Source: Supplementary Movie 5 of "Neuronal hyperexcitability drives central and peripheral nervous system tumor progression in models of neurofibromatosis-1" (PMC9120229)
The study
The authors culture central and peripheral neurons from mice carrying different germline Nf1 mutations, record their electrical and calcium activity, and ask how this relates to nervous system tumours.

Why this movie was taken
It is the "after" recording of a before/after pair (Movie 4 is before) testing tetrodotoxin (TTX, 1 µM), a blocker of voltage-gated sodium channels. The cells are primary retinal ganglion cell (RGC) neurons from postnatal Nf1+/neo mice (one Nf1 copy inactivated), grown 10 days in a 96-well plate. They are loaded with the calcium dye Fluo-8 (shown in grey, brighter when calcium rises). Single panel, wide-field imaging with a ×10 objective. The methods give 15 Hz acquisition and full fields of 2048 × 2048 pixels (1 × 1 mm); this file is 300 × 300 pixels and 300 frames, with no clock or scale bar, so its exact time step and scale are unsure.

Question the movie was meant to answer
What calcium activity, if any, do Nf1+/neo RGC neurons show over time after TTX treatment?

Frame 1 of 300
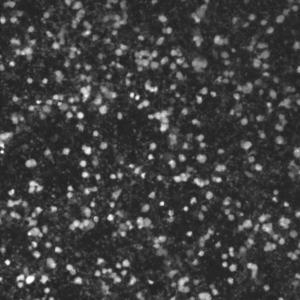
These are retinal ganglion cell neurons, the cells whose axons form the optic nerve, after ten days in culture with one Nf1 copy inactivated. Nf1 encodes neurofibromin, a brake on Ras, and other work ties its reduction to altered neuronal excitability. Normally, depolarisation opens voltage-gated sodium channels, the spike that follows opens voltage-gated calcium channels, and calcium enters the soma within milliseconds. Pumps and exchangers then clear it over hundreds of milliseconds to seconds, so Fluo-8 reports firing as a fast rise and slower decay. TTX plugs the sodium channel pore, so the recording asks which calcium events, if any, survive without sodium spikes. Survivors could come from calcium channels opened by subthreshold depolarisation, from internal stores, or from any glia present.

The culture holds hundreds of rounded, dye-loaded somata, some isolated and some in clumps, over a faint mottled background that probably includes fine neurites too thin to resolve here. Fluo-8 brightness differs between cells, but one frame cannot separate higher calcium from heavier dye loading, thicker or overlapping cells, focus, or dying cells with leaky membranes. The bright somata therefore cannot yet be called active; this frame only sets each cell's baseline, against which later transients must be judged.

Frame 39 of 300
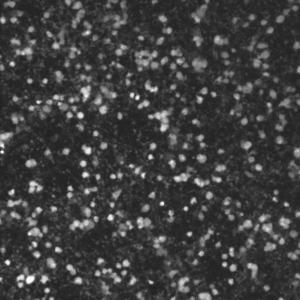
Nearly all the neurons are quiet: no bright soma, isolated or clumped, shows a fast Fluo-8 rise and slower decay, and no brightening sweeps the culture. In the recording made before TTX, about 17 faint somata in this field pulsed together every 2 to 3 seconds if the file keeps 15 Hz, so an interval of this length should hold about one shared burst. None of that size occurs. Two faint somata near the ring-shaped clump may brighten slightly together around 0.7 seconds, but this is barely above noise.

This fits sodium channels being plugged by TTX: without spikes, the membrane probably seldom depolarises enough to open high-threshold calcium channels, while pumps and exchangers hold calcium at rest. The bright somata say less, because they were silent before the drug too. One isolated bright soma has already begun to fade smoothly, losing nearly a tenth of its signal while most cells lose about 1%. A smooth fall with no rise before it looks more like dye loss, or calcium slowly falling, than firing.

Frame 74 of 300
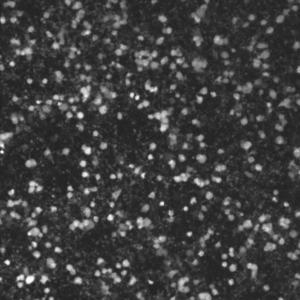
A little synchronous calcium activity appears to survive TTX. Three faint somata scattered around the ring-shaped clump, many cell diameters apart, brighten together at about 3.7 and 4.3 seconds if the file keeps 15 Hz. Each event lasts roughly a third of a second. The same three somata took part in the shared bursts before the drug, when their signals were several times larger. No other soma visibly joins, including those in the clumps, and no wave passes through the culture.

Small events that coincide in separate cells suggest a common input rather than independent release from stores. TTX leaves calcium channels, vesicle release and any gap junctions intact, and a small fraction of sodium channels might escape block. Any of these could provide weak, shared depolarisation, and the movie cannot separate them. The main effect is still the loss of the large bursts.

The isolated bright soma keeps fading and has now lost about a fifth of its starting signal, without any transient.

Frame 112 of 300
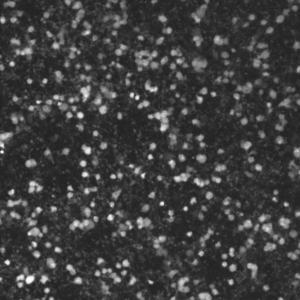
The same three faint somata brighten together twice more, at about 5 and 7.3 seconds if the file keeps 15 Hz, while the rest of the culture stays at resting calcium. Repeated coincidence in the same cells makes chance flicker unlikely and points to a weak coupled group that still receives a common drive under TTX. The events come at uneven gaps, unlike the regular rhythm before the drug, so the mechanism that paced the network is probably impaired.

Two or three full bursts would have been expected by now at the pre-drug pace, and none has come. That weakens the idea that these neurons are merely between bursts. It also argues against large calcium oscillations driven by calcium channels alone.

Not every bright cell holds steady. The isolated soma has lost about a quarter of its signal, and another soma fades more slowly. Most others have lost only about 2%, so general bleaching does not account for these two. Dye leak or a falling resting calcium could.

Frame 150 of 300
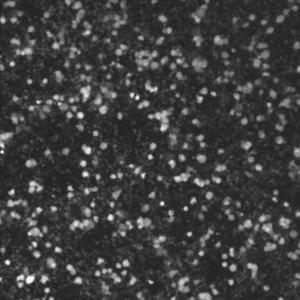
The culture goes quiet halfway through the recording, about 10 seconds in if the file keeps 15 Hz. Even the three faint somata that brightened together earlier show no clear event in this interval, and neighbours within clumps brighten neither together nor in sequence. Fluo-8 has fallen by only about 3% in a typical soma, so bleaching is not hiding activity.

Widely spaced synchronous firing was the main alternative to block, since retinal waves in the intact embryonic retina come about 80 seconds apart (PMC9988258). These cultured cells kept a much faster rhythm before the drug, with bursts every 2 to 3 seconds, so a pause this long is not their usual gap. Sodium-channel block remains the simplest reading, because TTX would stop both a cell's own spikes and the spikes that recruit neighbours through synapses. The movie cannot separate these two effects.

The isolated fading soma has now lost nearly a third of its signal without changing shape or place, which makes drift out of position unlikely.

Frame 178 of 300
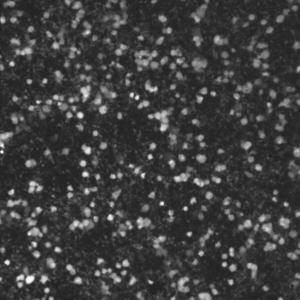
Nearly all the neurons stay at resting calcium, now about 12 seconds in if the file keeps 15 Hz. No soma shows a clear transient, and the three faint cells that brightened together earlier show only changes too small to tell from noise.

The dose helps explain the loss of the large bursts. The main central sodium channels, Nav1.1, Nav1.2 and Nav1.6, are TTX-sensitive, so 1 µM should leave little of their current to start a spike. The block need not remove every sodium current: TTX-resistant Nav1.8 has been reported in retinal ganglion cells (PMC13211846), and is one possible source of the small earlier events, along with calcium channels. Other work also links Nf1 mutation to HCN channels, which help set resting voltage (PMC11157622). If reduced Nf1 shifts that voltage here, the shift alone does not restore the bursts.

Slow fading now affects several somata by more than 15%, while most lose about 4%. One member of a touching pair fades clearly while its partner fades much less, so the cause acts within single cells rather than across the field.

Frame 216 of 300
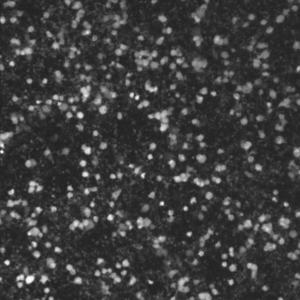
The three faint somata brighten together again at about 13.5 seconds, if the file keeps 15 Hz, in an event somewhat larger than the earlier ones. It is over within about half a second, and no other soma clearly joins. Weak synchronous activity therefore recurs under TTX but has not recruited the wider group that burst together before the drug. One larger event is too little to show that the block is wearing off. TTX normally stays effective while it is in the medium.

A different change starts at the end of this interval. The end soma of a short chain near the centre of the culture, steady until about 14 seconds, begins to lose Fluo-8 signal, with no rise first. Its neighbour in the chain is unchanged.

Health remains a concern for the bright silent somata. If the dye was loaded in its usual ester form, trapping it needs working esterases and an intact membrane, so many were probably alive at loading. That does not show they can fire, and most were silent before TTX too. A response to direct depolarisation would test it.

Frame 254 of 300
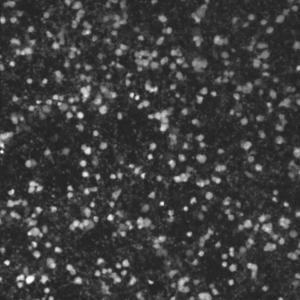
The end soma of the central chain loses most of its Fluo-8 signal, falling by nearly 80% over about two seconds, between roughly 14 and 16 seconds if the file keeps 15 Hz. No rise precedes the fall, and the next cell in the chain stays steady, so this is not a spike-driven transient or activity passing between neighbours. A sideways shift is unlikely, because no matching brightness appears beside it. Membrane failure with dye escaping into the medium is probably the best explanation, since so little signal remains. Detachment upward out of focus, or collapse of a long-sustained high calcium level, could look similar.

The rest of the culture shows no clear transient. The three faint somata that have brightened together stay within noise, and the isolated fading soma, now at about half its starting signal, continues its slow decline. The contrast between that gradual loss and the abrupt one in the chain suggests two different processes, or one process at very different rates. Neither resembles the rhythmic bursts seen before TTX, whose absence still fits sodium-channel block.

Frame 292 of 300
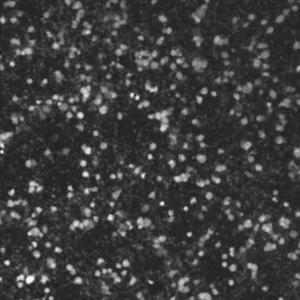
The three faint somata produce their largest shared event at about 17.8 seconds, if the file keeps 15 Hz, and another begins to rise just before the interval ends. The larger one lasts under half a second and peaks at about the same moment in all three, but reaches only about a quarter of those cells' size before the drug. The other faint somata that used to burst with them show no detectable response. TTX has therefore reduced a network rhythm to a weak, irregular remnant in a few cells rather than abolished every calcium event.

The remnant shows that some calcium entry or release can still be triggered together in separate cells. Weak transmitter release, electrical coupling, calcium channels or incompletely blocked sodium current could each contribute. Nothing here stimulates or blocks these routes, so they remain guesses.

The end soma of the central chain stays dim, neither recovering nor fading further, while the next cell holds steady. The completed, lasting loss supports dye escape or detachment over a calcium cycle.

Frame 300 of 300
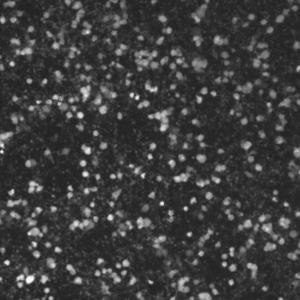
The neurons end the recording largely at rest under TTX, about 20 seconds in if the file keeps 15 Hz. The three faint somata finish one last small shared event, peaking at about 19.5 seconds and decaying before the final frame. The central chain's end soma stays dim and the next cell in the chain steady. No larger burst follows.

The reduction matters for tumours because, in other work, Nf1-mutant neurons release midkine when active. Midkine acts on T cells, which in turn make tumour-associated monocytes release the growth factor Ccl5, so the neurons support optic glioma growth indirectly (PMC11157622). If most calcium entry in these neurons depends on sodium spikes, as the loss of the large bursts suggests, blocking spikes would probably reduce such release. The small events that persist need not drive release to the same extent. This movie measures neither release nor tumour growth, and the size of the TTX effect rests on comparison with Movie 4.

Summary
In retinal ganglion cells, depolarisation opens voltage-gated sodium channels. The resulting spike opens calcium channels, and pumps and exchangers then clear the calcium that enters. Fluo-8 in the soma reports this as a fast rise and slower decay. TTX plugs most sodium channels but leaves calcium channels, vesicle release and internal stores available.

Before the drug (Movie 4), about 17 mostly faint somata in this field burst together every 31 to 48 frames, or 2 to 3 seconds if the file keeps 15 Hz. Under TTX (frames 1–300, about 20 seconds), no burst of that size or extent occurs. Three faint somata around the ring-shaped clump, all members of the earlier group, still brighten together weakly and irregularly, near frames 56, 64, 76, 110, 203, 267 and 294. The largest event reaches about a quarter of their pre-drug size. Hundreds of other somata show no clear transient.

Signal also falls in some cells without any rise. The end soma of the central chain loses nearly 80% of its signal around frames 215–244 (about 14 to 16 seconds) and stays dim. An isolated soma fades smoothly from the start and loses about half. A typical soma loses 6%.

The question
After TTX, these Nf1+/neo neurons lose their large synchronous bursts and keep only a small remnant: brief, weak, shared events in three faint somata. This fits a rhythm that depends mainly on sodium spikes. The remnant suggests that calcium channels, weak synaptic or electrical coupling, or sodium current that escapes block can still produce small coordinated signals.

The answer is clear for large or widespread activity and good for the three-cell events, which coincide repeatedly. It is weaker for other cells, because changes of a few per cent and calcium in neurites would be missed. Before and after are one pair with no vehicle control, and many cells shifted position between the two recordings, so time and handling cannot be fully excluded. The movie has no Nf1 wild-type comparison.

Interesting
Three separate somata keep brightening together under 1 µM TTX. I am fairly sure of the events, not of their cause. Repeating the recording with higher TTX, then with calcium-channel, synaptic and gap-junction blockers, would show which route carries them.

Most active somata before TTX are faint, while most bright ones are silent in both recordings. The bright cells may carry more dye, have high resting calcium, be unhealthy, or be a different cell type. I am confident of the pattern, not of the reason. Ratiometric calcium imaging followed by staining for RBPMS (a ganglion cell marker), glial markers and a viability marker would test this.

One chain soma loses most of its signal in about two seconds, while a few others fade over the whole recording. I am confident that both happen. Membrane failure with dye loss is likely for the first, while slow leak or falling calcium could explain the second. A membrane-impermeant death dye plus a calcium-insensitive dye would separate these.

